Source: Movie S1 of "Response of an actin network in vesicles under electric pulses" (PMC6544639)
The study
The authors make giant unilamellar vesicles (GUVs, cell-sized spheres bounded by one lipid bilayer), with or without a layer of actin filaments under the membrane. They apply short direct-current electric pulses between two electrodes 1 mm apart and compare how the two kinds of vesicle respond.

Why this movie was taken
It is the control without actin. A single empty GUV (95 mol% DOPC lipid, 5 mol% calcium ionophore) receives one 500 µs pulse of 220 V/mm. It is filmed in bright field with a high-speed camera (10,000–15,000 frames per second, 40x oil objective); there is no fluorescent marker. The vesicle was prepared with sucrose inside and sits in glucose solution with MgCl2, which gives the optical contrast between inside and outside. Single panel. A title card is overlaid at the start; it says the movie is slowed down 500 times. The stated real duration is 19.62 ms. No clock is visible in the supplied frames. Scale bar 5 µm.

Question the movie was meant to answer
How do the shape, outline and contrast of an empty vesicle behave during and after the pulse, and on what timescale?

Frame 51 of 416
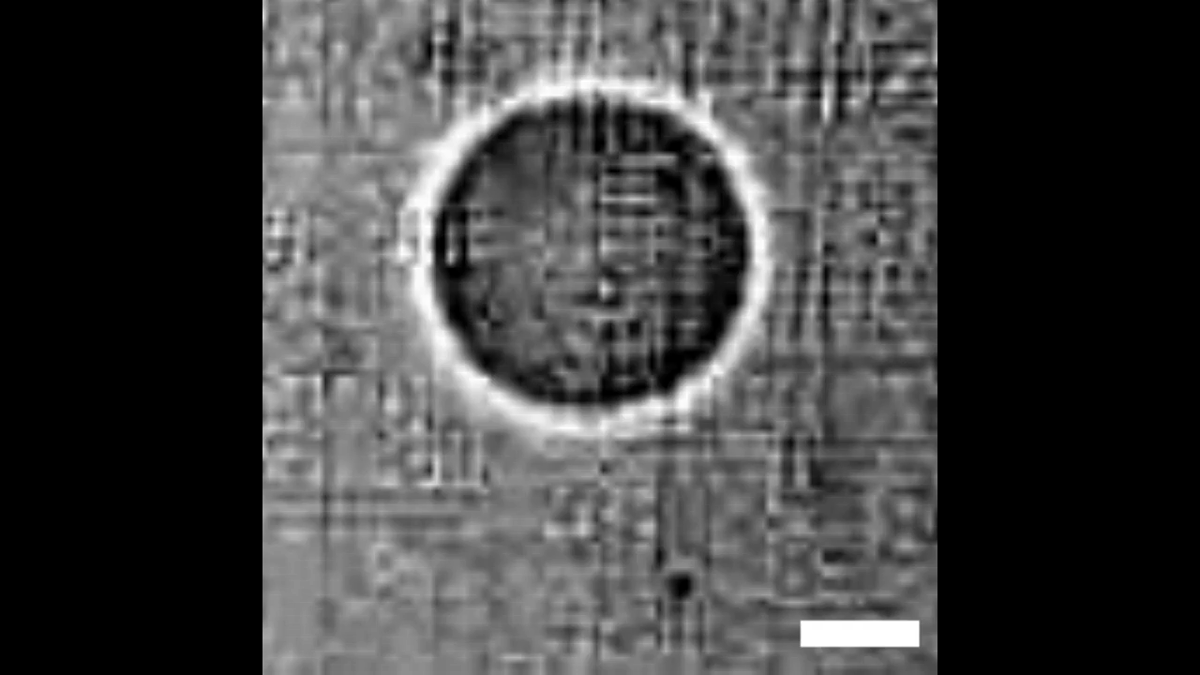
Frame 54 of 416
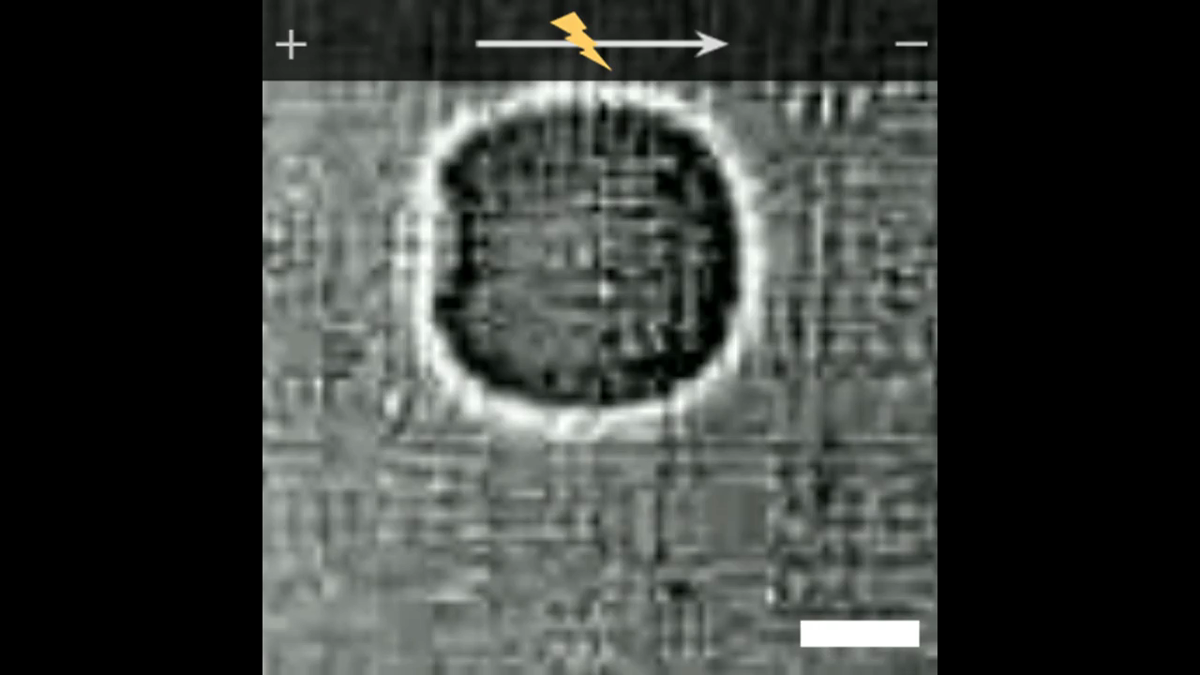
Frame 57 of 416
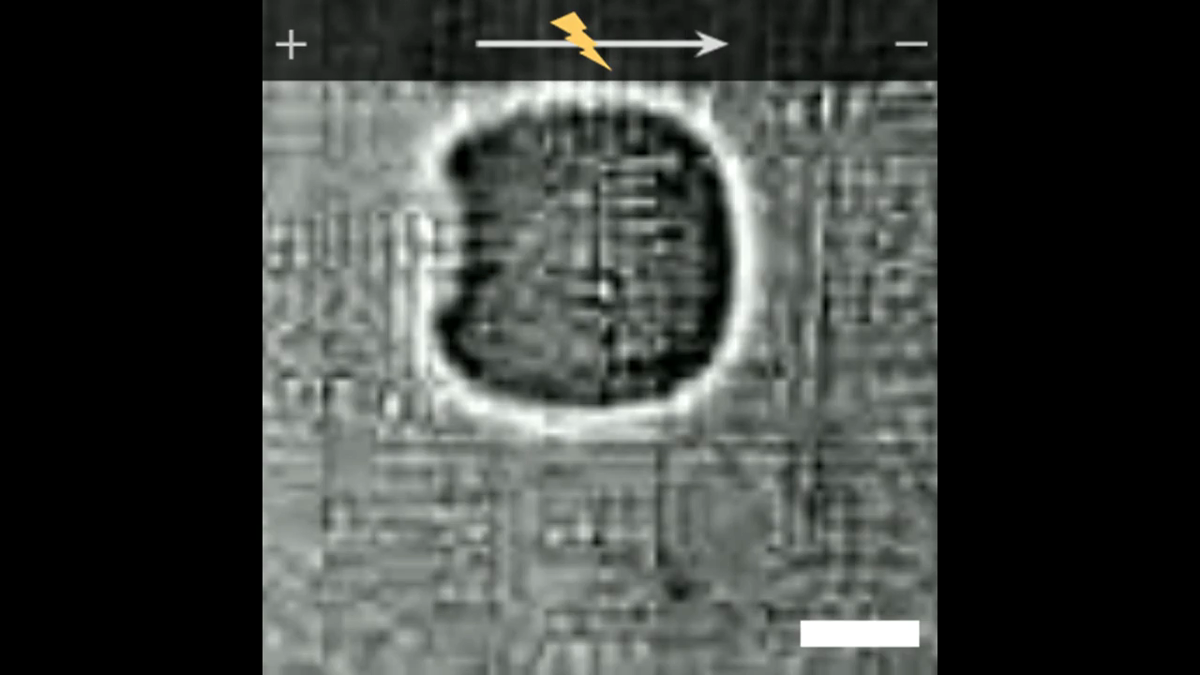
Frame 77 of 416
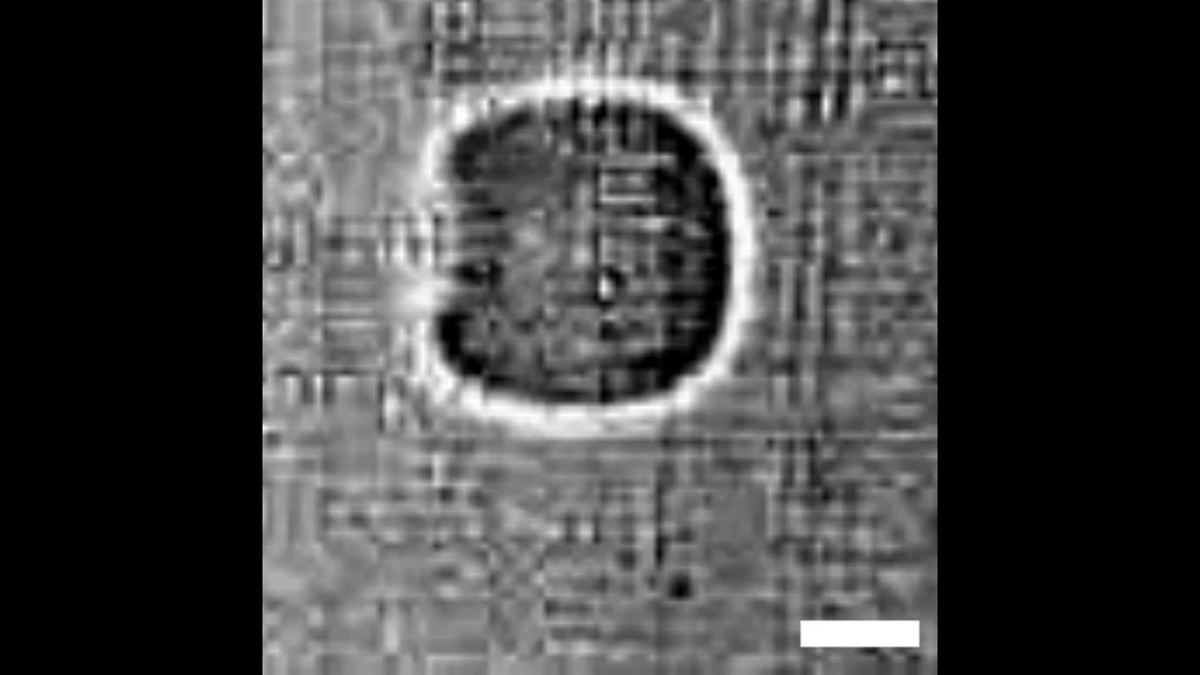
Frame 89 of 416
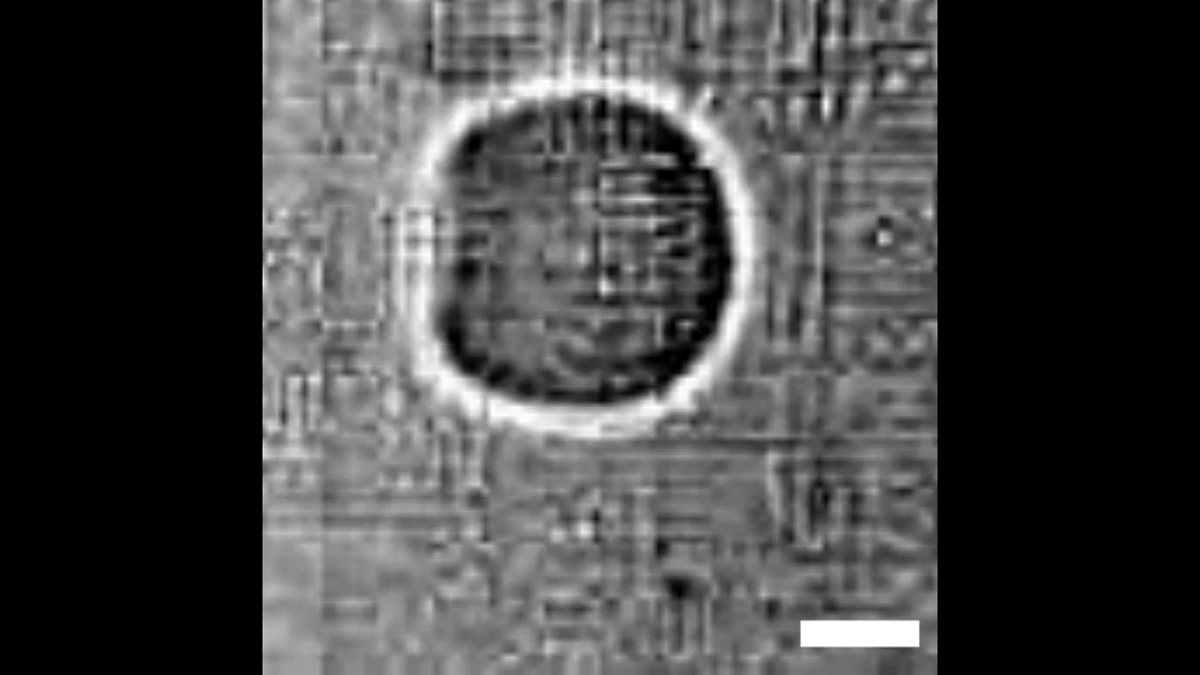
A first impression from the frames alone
The apparent volume loss is nearly complete before the gap is widest. From the notes' measurements: during the stall the width equals the resting value and the length is 5-6% short, which gives about 5-6% less volume if the shape is symmetric about the field axis. The final sphere is 2% smaller across, again about 6% less. Inference: the later rounding, while the gap narrows, takes place at nearly constant volume and visible area, because a slightly oblate shape and a sphere of equal volume have almost the same area. Little net outflow is then left for the period when the gap is largest, which weakens the idea that continuing leakage causes the stall. Most loss would belong to the first few milliseconds. The alternative is that the vesicle bulged along the unseen optical axis, so that the early loss is only apparent.

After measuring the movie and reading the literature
Vesicle keeps losing volume after its gap peaks
In the one cell-sized lipid bubble filmed with a hole torn by an electric pulse, the volume estimated from its outline kept falling by about 3 to 4.5% after the hole was widest, so the claim that the loss was nearly over by then does not hold; whether leakage through that visible hole is the cause was not shown.

Two tests come first because they limit what can be said. No side view exists, so axial symmetry cannot be checked. And when I compared the rate of volume loss with the size of the visible gap, they did not correlate significantly.

An empty lipid vesicle hit by one pulse opens a gap facing the positive electrode. The first reader proposed that the 5-6% volume loss was nearly complete before the gap was widest, so later rounding was at constant volume and continuing leakage was unlikely to cause the stall.

In this one vesicle the numbers behind that do not hold. At the stall, frames 142-160, the vesicle is 3-5% short but 1-3% wider than at rest, not equally wide. Its estimated volume is only about 1% below rest; the final deficit is 3.4-5.2%. From the stall to frames 340-380 the estimate falls 3.7-4.6% in 18 of 18 half-level settings, 3.1-3.2% with the bright rim and about 3.5% by cross-correlation. In 39 of 39 exposures after frame 340 it lies below the lowest stall value, for two edge definitions and four gap windows. This is the refutation the reader named.

Artificial warps of late frames were recovered within 0.1%, and within 0.2% with part of the rim faded to imitate the gap. The side-view area also falls, where rounding at constant volume should raise it about 2%. A bulge along the optical axis would make the late loss larger, not smaller.

What speaks against a neat leakage story: estimated volume rises an impossible 3% just after the pulse, so early values are inflated. Counted from that level, about half of the fall precedes or coincides with the widest gap. Loss is fastest before the gap is widest, and the half-level trace is flat by frames 246-272 while about 60% of the rim deficit remains. So outflow through the visible gap is a likely cause, of the right order of magnitude with an assumed edge tension, but inferred. Smaller invisible pores are not excluded.

S2, an actin vesicle without a macropore, shows no comparable decline but is noisy and short; S3 is too slow. Neither repeats the case.

The paper plots only a/b for this vesicle, reports area loss for others and assumes conserved volume in its energy estimate. Slow leak-out during pore closure is already described for electroporated vesicles (PMC9710609). What remains is an ordinary volume trace from one vesicle. The reader's argument against leakage falls; that leakage causes the stall remains untested.

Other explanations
1. First reader's reading (loss nearly complete before the gap is widest, then constant volume): about 4%. For: length recovers while width shrinks; counted from the inflated post-pulse level, about half the fall is early. Against: its own refutation criterion is met in 39 of 39 exposures, and area moves the wrong way.
2. Shape not axially symmetric, so the late fall is only apparent: about 6%. Needs the depth at the stall about 1% below the final diameter while the in-plane width is 2-3% above it, the opposite of the proposed optical-axis bulge. The unphysical +3% early shows the geometry does mislead in the squarish state. No side view exists.
3. Volume lost also through invisible smaller pores, with the visible gap secondary: about 20% as an alternative to (b). For: early loss with little visible gap. No dye or pore marker, so untested.
4. Defocus or display processing: remainder. Halo thickness changes under 1 display px, the width about 9 display px.

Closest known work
PMC9710609 (PoET; passages opened) is nearest: pores in electroporated vesicles grow, stabilise, shrink slowly in a leak-out regime, then close fast, citing Brochard-Wyart 2000 and Portet and Dimova 2010. Same: outflow continues during slow closure. Differs: pore radius measured, not vesicle volume. Left as new: only a volume trace for this one vesicle.
PMC8188222 (passages opened): macropores of 0.5-5 um closing in about 50 ms, vesicle rounds up; no volume trace in the passages read.
PMC6544639 (source, opened): same vesicle, a/b only.
Riske and Dimova 2005 (cited by the source) and Karatekin 2003 (recalled): searches did not return them, not opened.

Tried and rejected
Loss rate against gap size: no significant correlation, so a tight link was dropped. Dimmed title-card exposures as extra rest frames: half-level edge biased (width 316-320 against 312 display px), ridge only. Cross-correlation before about frame 100: poor fit. Interior brightness as a leak gauge: inside and outside vary together. Wide gap windows: length becomes unreliable. Chord across the gap: same conclusion. Dust speck: about 4 display px of scatter between frames 51-57 and 51, none progressive later. Time base: about 0.113 ms per exposure from 19.62 ms over 173 exposures, approximate. First script failed on a missing module.

